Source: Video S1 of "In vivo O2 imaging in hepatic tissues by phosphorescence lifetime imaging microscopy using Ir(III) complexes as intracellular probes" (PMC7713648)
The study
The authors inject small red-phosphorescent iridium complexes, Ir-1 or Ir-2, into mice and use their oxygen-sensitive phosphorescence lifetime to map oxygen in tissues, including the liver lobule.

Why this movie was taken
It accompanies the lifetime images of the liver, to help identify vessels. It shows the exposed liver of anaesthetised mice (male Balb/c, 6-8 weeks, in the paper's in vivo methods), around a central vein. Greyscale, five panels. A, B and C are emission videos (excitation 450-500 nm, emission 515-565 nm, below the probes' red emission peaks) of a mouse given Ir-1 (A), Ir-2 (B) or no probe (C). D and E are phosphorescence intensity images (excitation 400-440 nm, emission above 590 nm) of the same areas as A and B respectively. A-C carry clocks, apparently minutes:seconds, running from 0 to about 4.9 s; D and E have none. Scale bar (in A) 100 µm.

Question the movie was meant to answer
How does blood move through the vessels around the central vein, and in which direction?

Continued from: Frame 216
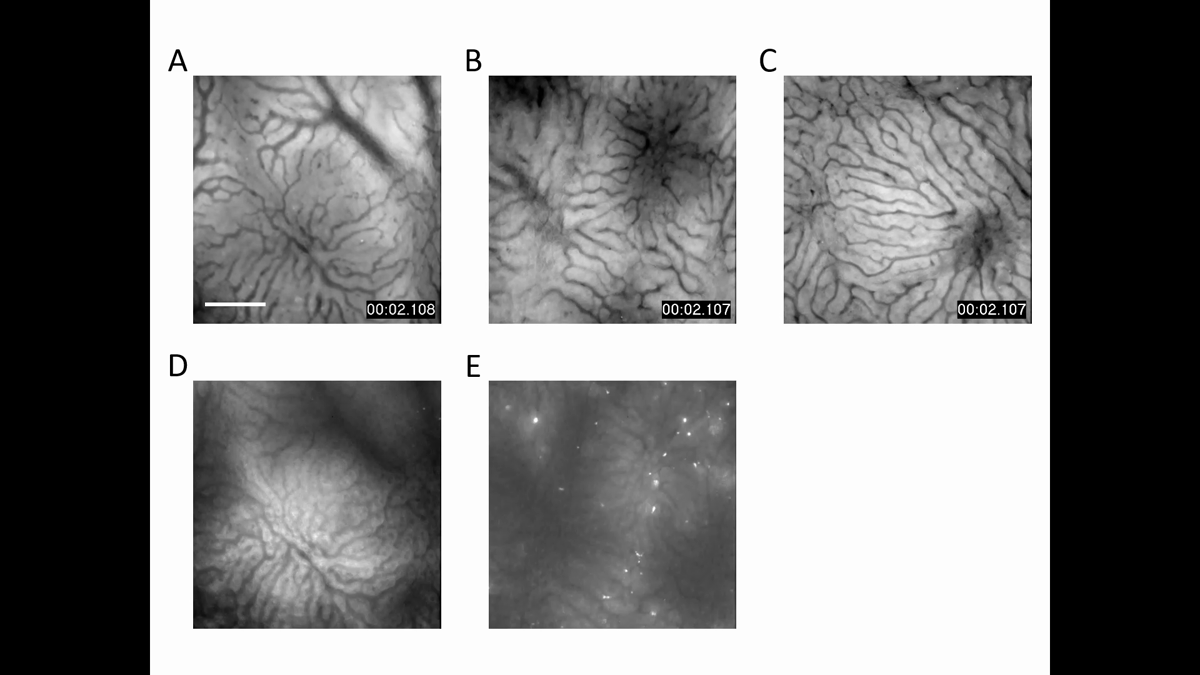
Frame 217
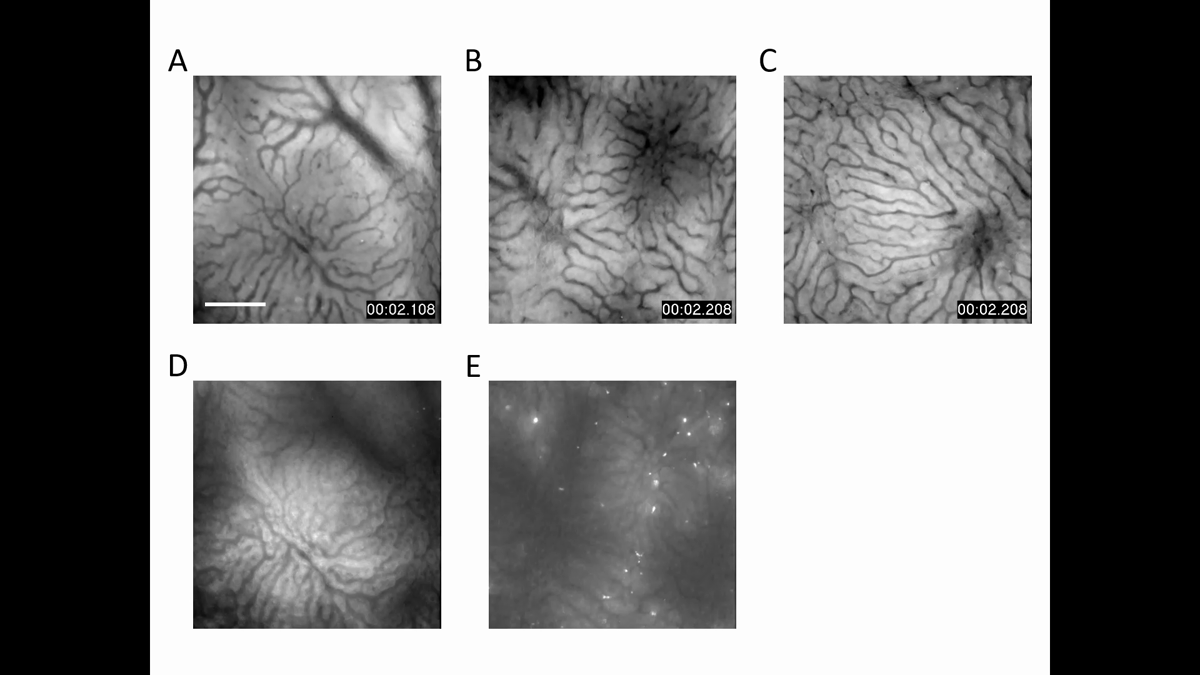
This is a second showing of the 0.1 s in which the Ir-2 liver sharpens, so it adds no new cycle. The left trunk and its neighbouring sinusoids regain dark, crisp edges together with the hepatocyte plates, and the sinusoids around the dark hub sharpen less. Tissue moving through focus, more strongly on the trunk side, still fits best, with the trunk blood-filled throughout.

The probe-free liver keeps its long radial sinusoids continuous to the hub at the same calibre. Small contrast changes along these channels are probably the red-cell bands passing; a step of 0.1 s moves them only about 10-15 µm, too little to read direction by eye but consistent with the inward flow seen over longer stretches. The Ir-1 liver's clock has not advanced, so its sameness says nothing about its perfusion.

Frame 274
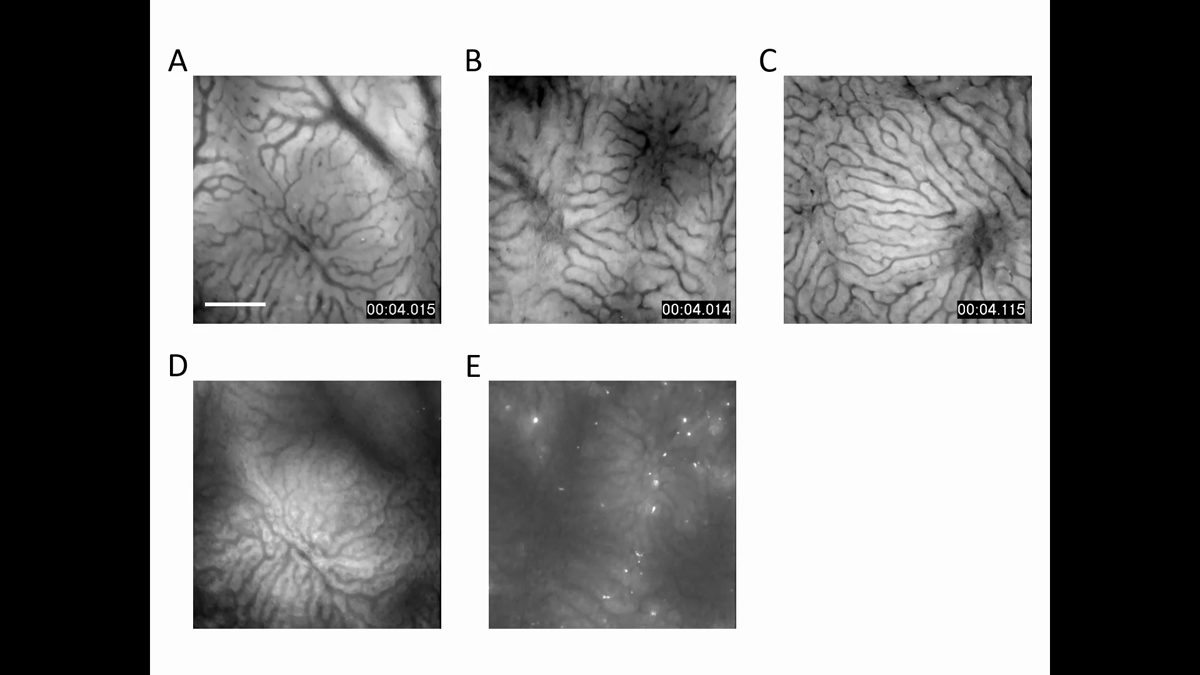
The second showing of 2.2-4.0 s again displays blood entering and crossing single sinusoids. In the probe-free liver, a short pale stretch enters the outer end of a radial channel near 3.0 s, hesitates at about 3.4-3.8 s and then moves on toward the hub with a dark red-cell column behind it. In the Ir-2 liver, red cells fill the arching sinusoid by about 2.5 s and the pale stretch ahead of them reaches the dark hub by about 3.8 s. As a replay this adds no independent evidence, but inward flow is plain.

The probe-free speck returns at 2.3, 2.8, 3.3 and 3.8 s in the same place, each time as the hub looks more diffuse, while the channels keep their width. That is tissue motion. With the earlier flashes the rhythm is close to 0.47 s, the same as the Ir-2 blurring. Breathing near 127 per minute would explain it, though a faster heartbeat sampled ten times a second could look identical.

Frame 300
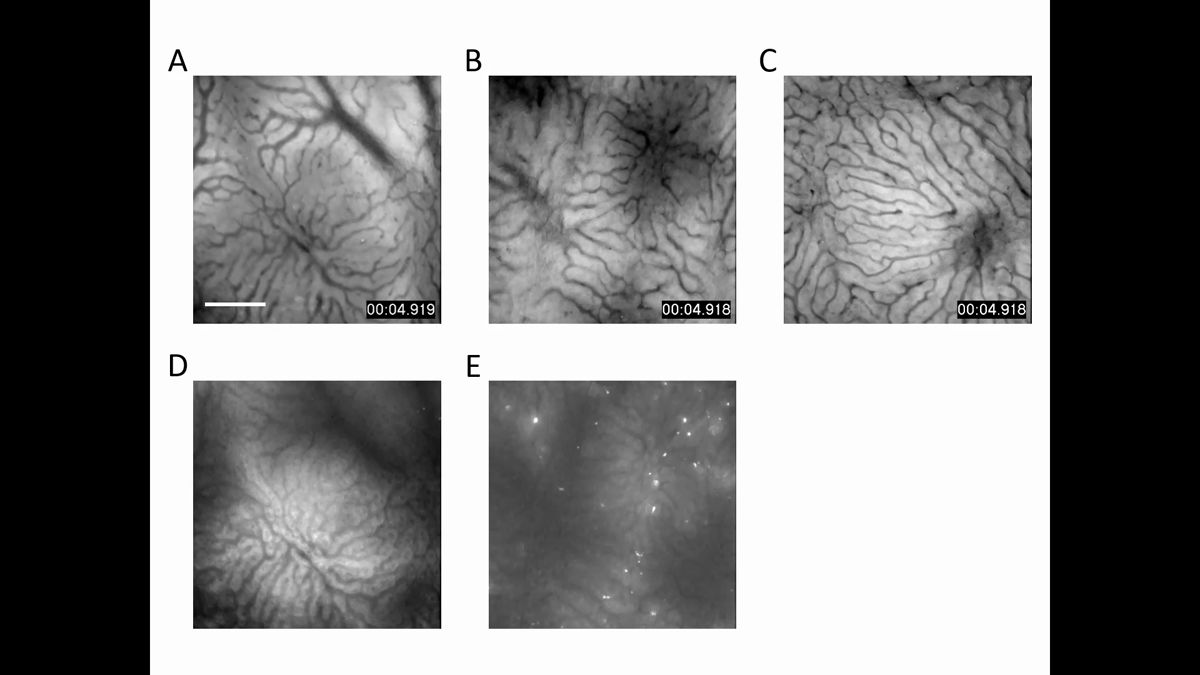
Blood in one radial sinusoid of the probe-free liver moves toward the hub. The dark column that has been following the pale stretch since about 3.2 s thickens into a bead by 4.5 s and lies nearer the hub in each of the following images, ending with the pale stretch ahead of it. The advance of about 30 µm in 0.4 s, near 75 µm/s, is slower than the 125 µm/s of bands in neighbouring channels, as expected if a leukocyte or another obstruction leads the column. Packed red cells behind a plasma gap would look similar.

Neighbouring channels stay filled and carry blood the same way. In the Ir-2 liver, bands still leave the left trunk; in the Ir-1 liver, they still approach the central trunk. The fixed bright speck flashes at 4.2 and 4.7 s with a softer hub, continuing the 0.47 s rhythm of tissue motion.

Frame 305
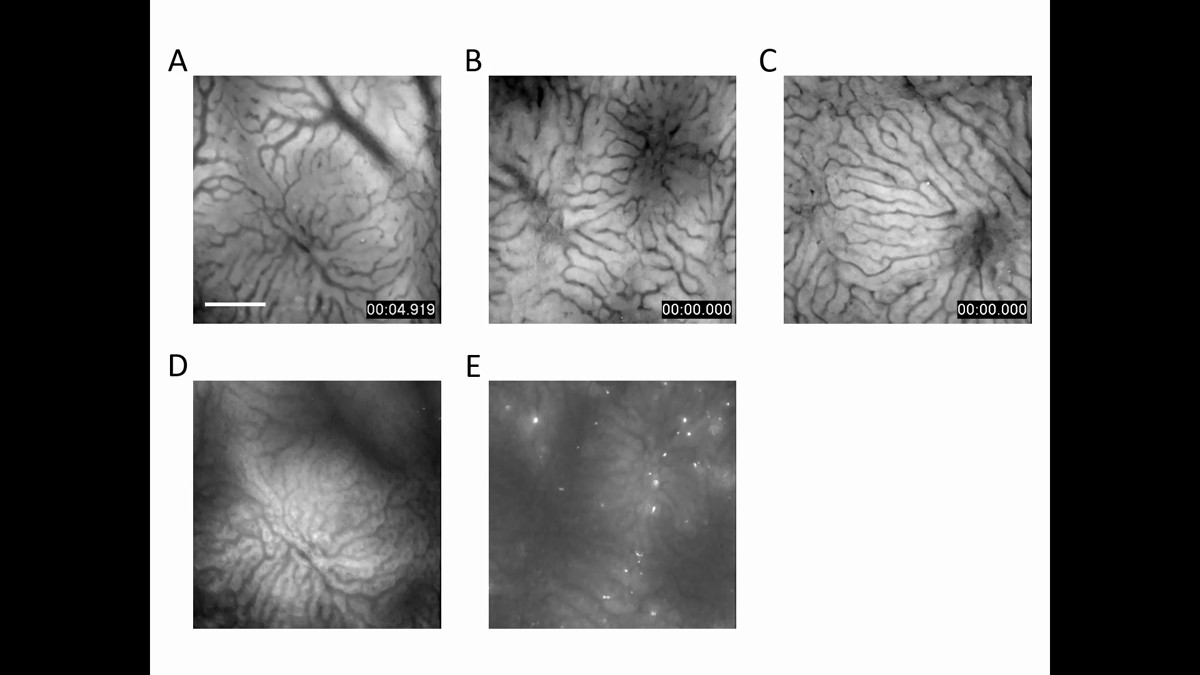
The Ir-2 and probe-free recordings have returned to their starts, while the Ir-1 clock still shows its last image, so none of the abrupt change is the circulation responding. The Ir-2 liver's left trunk and neighbouring plates regain crisp edges, which fits focus. The sinusoid arching into its dark hub loses its red cells along the upstream limb, because this is how it was before it filled.

In the probe-free liver, the bead and pale stretch vanish with the restart. The fixed bright speck reappears along with a broader, more diffuse hub, the usual pairing. Its flashes, at about 0, 0.4-0.5, 0.9, 1.4, 1.8, 2.3, 2.8, 3.3, 3.8, 4.2 and 4.7 s, follow a cycle of 0.47 s, or 127 per minute. That could be breathing or an aliased heartbeat.

The same radial sinusoid also ends darkly just short of this hub in both images. That end lies nearly 90 µm beyond the bead's last position, so it is a separate, standing feature, probably where the vessel dips deeper, and does not weaken the evidence for inward flow.

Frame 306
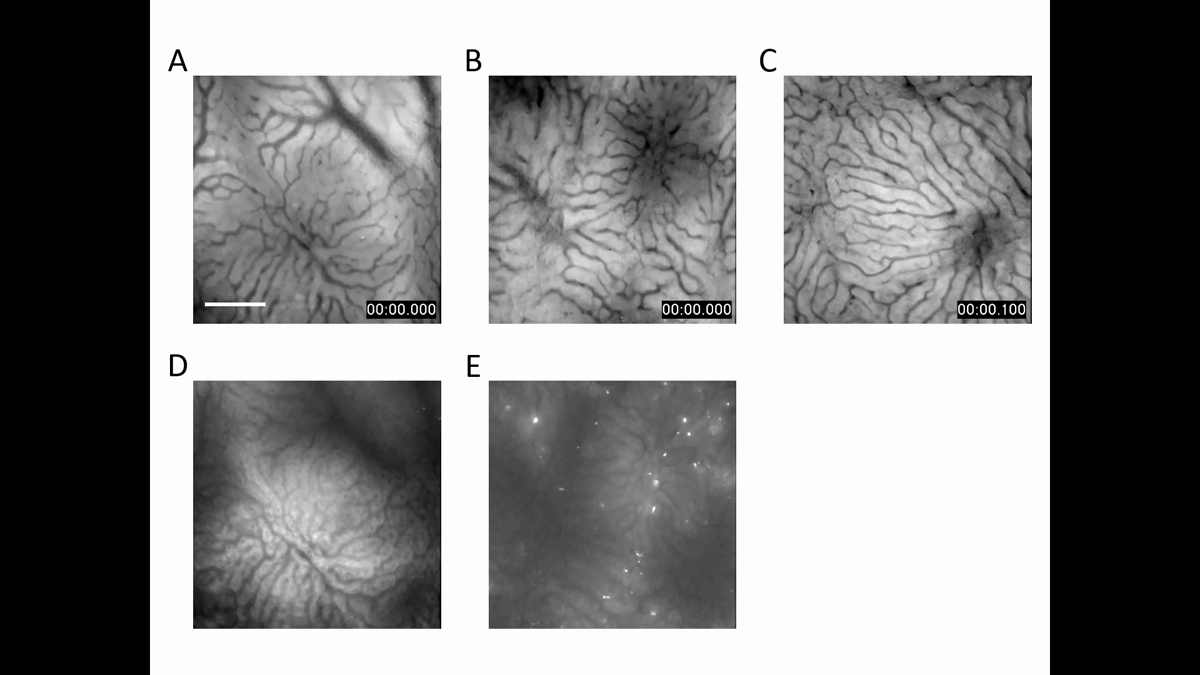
The probe-free liver's tissue settles from one of its repeated displacements within 0.1 s: the fixed bright speck fades, and the diffuse hub becomes more compact while its radial sinusoids sharpen. Each displacement lasts only 0.1-0.2 s in a cycle of about 0.47 s. Anaesthetised mice often breathe in short inspirations with longer pauses, which would suit this, though a heartbeat aliased by the sampling would also fit. Because this is the opening interval replayed, it does not add another cycle.

The radial sinusoid that ends darkly short of this hub does so in both views, as expected for a vessel dipping out of focus there.

The Ir-1 recording has now restarted too. The wide vessel and the sinusoids converging on the central trunk keep their routes and calibre, but part of the tissue sits up to about 4 µm from its final position, a small slip of the organ with no vascular meaning. The Ir-2 clock has not advanced.

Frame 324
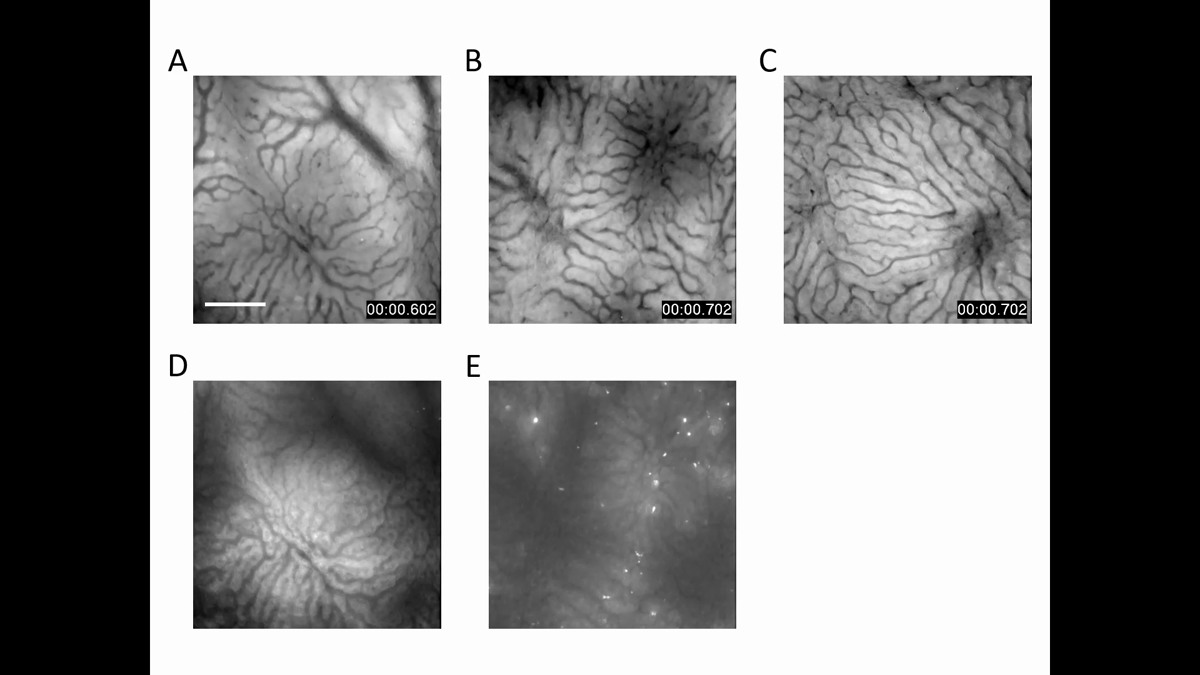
The lobular circulation shows no new behaviour in this third showing of the opening 0.6-0.7 s. Red-cell bands again run to the probe-free hub and away from the Ir-2 left trunk, at unchanged calibre, which adds no independent evidence of flow.

The radial probe-free sinusoid that ends darkly just short of the hub keeps that end in the same place throughout, while bands in the channels around it travel about 60-90 µm. The end is therefore a standing feature, such as the vessel dipping out of focus, and not a stalled column of red cells.

The fixed bright speck flashes weakly across 0.4 and 0.5 s, where a 0.47 s rhythm predicts it; the flash straddles two images, which probably makes it fainter. Tissue motion with that period fits, and its source, breathing or heartbeat, is unresolved.

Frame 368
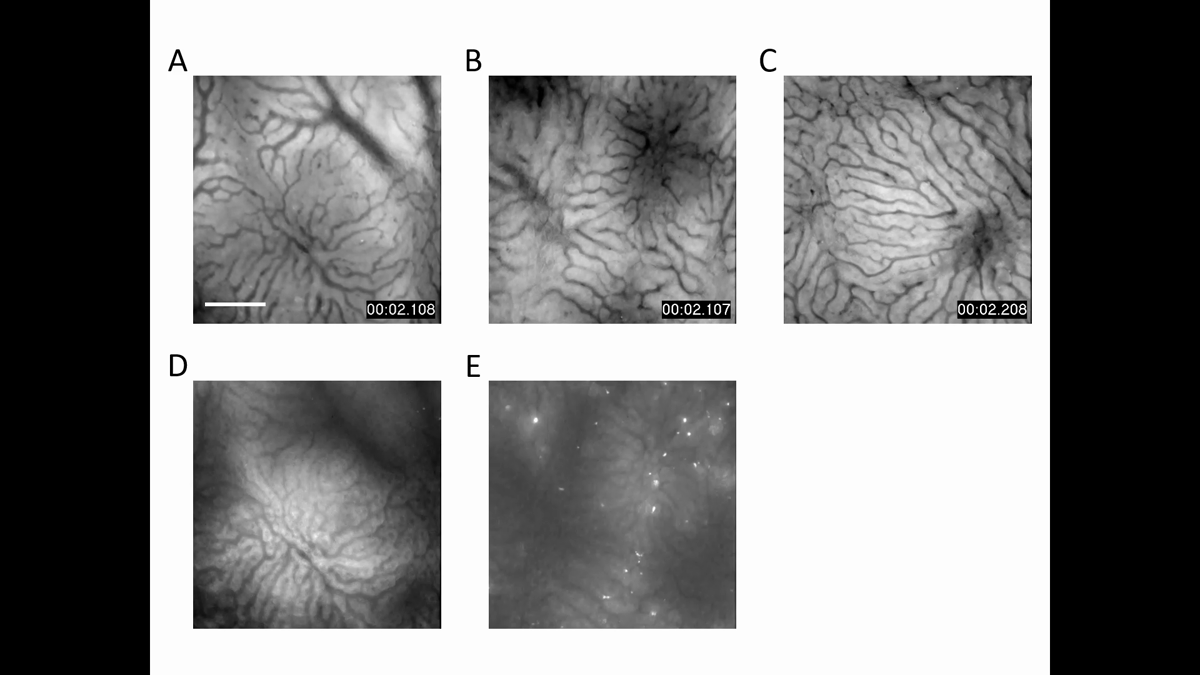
The third showing of 0.6-2.1 s repeats the inward flow in all three livers without testing it independently.

In the Ir-2 liver, the sinusoid curving into the dark hub stays dark in its last part but pale upstream, and the upstream limb is faintest from about 1.5 to 2.1 s. Its isolated bead creeps at about 10 µm/s while bands in other Ir-2 sinusoids move at about 70 µm/s. One channel can thus be nearly stalled beside freely flowing ones, perhaps behind a leukocyte. The left trunk and its plates pale on a different schedule, about every 0.47 s, so tissue motion near the trunk and traffic in this sinusoid are separate processes.

In the probe-free liver, the radial sinusoid ending darkly short of the hub still ends in the same place, as a fixed dip in the vessel would. The speck flashes at 0.9, 1.4 and 1.8 s, in step with the 0.47 s rhythm of tissue motion.

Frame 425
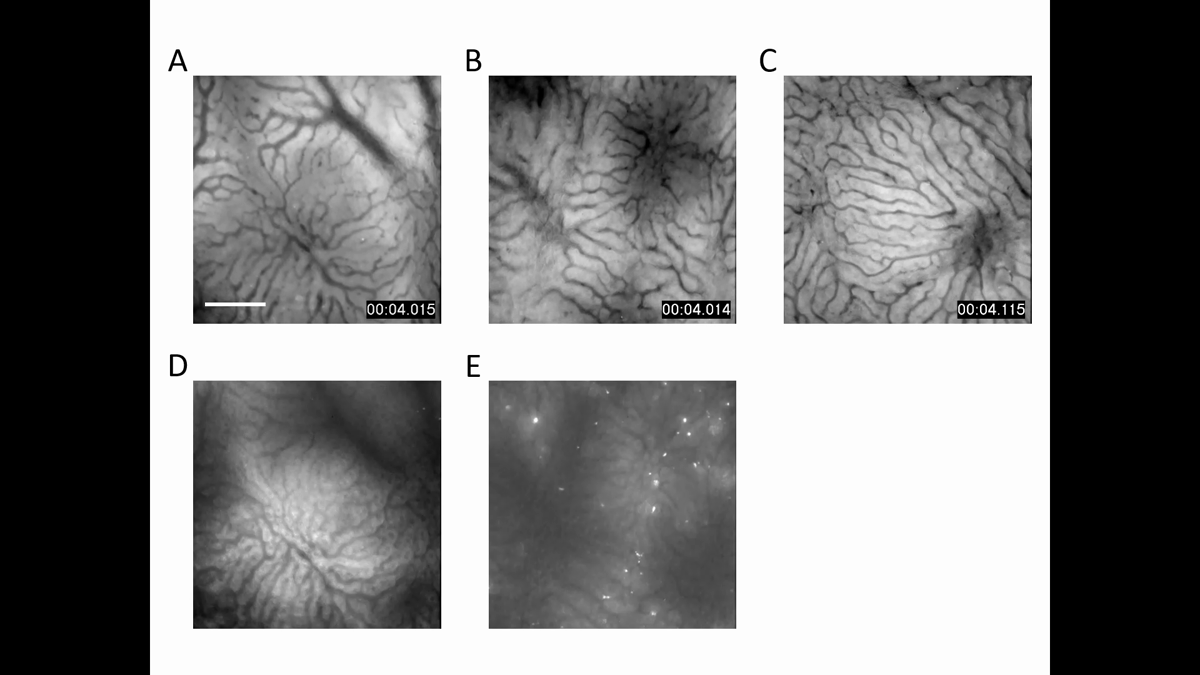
The third showing of 2.2-4.0 s again holds the clearest traffic in single sinusoids, although as a replay it adds no independent evidence. In the Ir-2 liver, red cells fill the pale upstream limb of the sinusoid curving into the dark hub by about 2.5 s, push the pale stretch ahead of them into the hub by about 3.8 s, and keep the channel filled. A nearly stalled sinusoid has therefore been reperfused. The left trunk and its plates meanwhile blur and recover about every 0.47 s, a separate effect of tissue motion.

In the probe-free liver, a pale stretch enters the outer end of a radial sinusoid near 3.0 s and moves toward the hub with dark, packed red cells behind it, slowing at about 3.4-3.8 s as if squeezing past a tight place. This is the same channel that ends darkly short of the hub. That end does not move, so it is vessel geometry, probably a dip in depth. The speck and the diffuse hub coincide at 2.3, 2.8, 3.3 and 3.8 s.

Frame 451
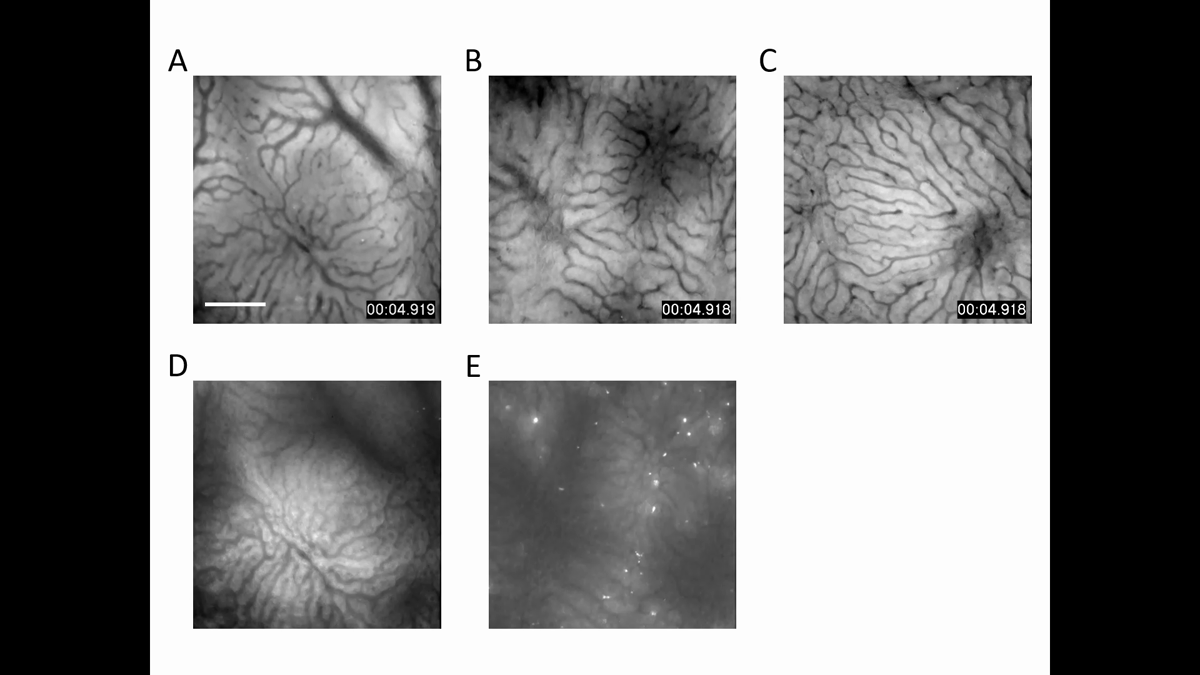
Blood in the probe-free liver reaches the hub by inward flow, and one sinusoid shows it plainly to the end. The dark column behind the pale stretch becomes a bead by about 4.5 s and advances roughly 30 µm more by 4.9 s, near 75 µm/s. Since it began to cross the channel at about 3.2 s, it has covered more than 100 µm. Its last position is nearly 90 µm short of the channel's standing dark end, so that feature cannot explain it, and neighbouring sinusoids hold their positions, so tissue motion cannot either. Packed red cells behind a plasma gap, perhaps one opened by a slow leukocyte, fit best.

Bands in neighbouring channels run the same way. In the Ir-2 liver they leave the left trunk, and those beside the dark hub approach it; in the Ir-1 liver they leave the side of the wide vessel for the central trunk. The fixed speck and diffuse hub pair near 4.2 and 4.7 s, part of the regular tissue motion.

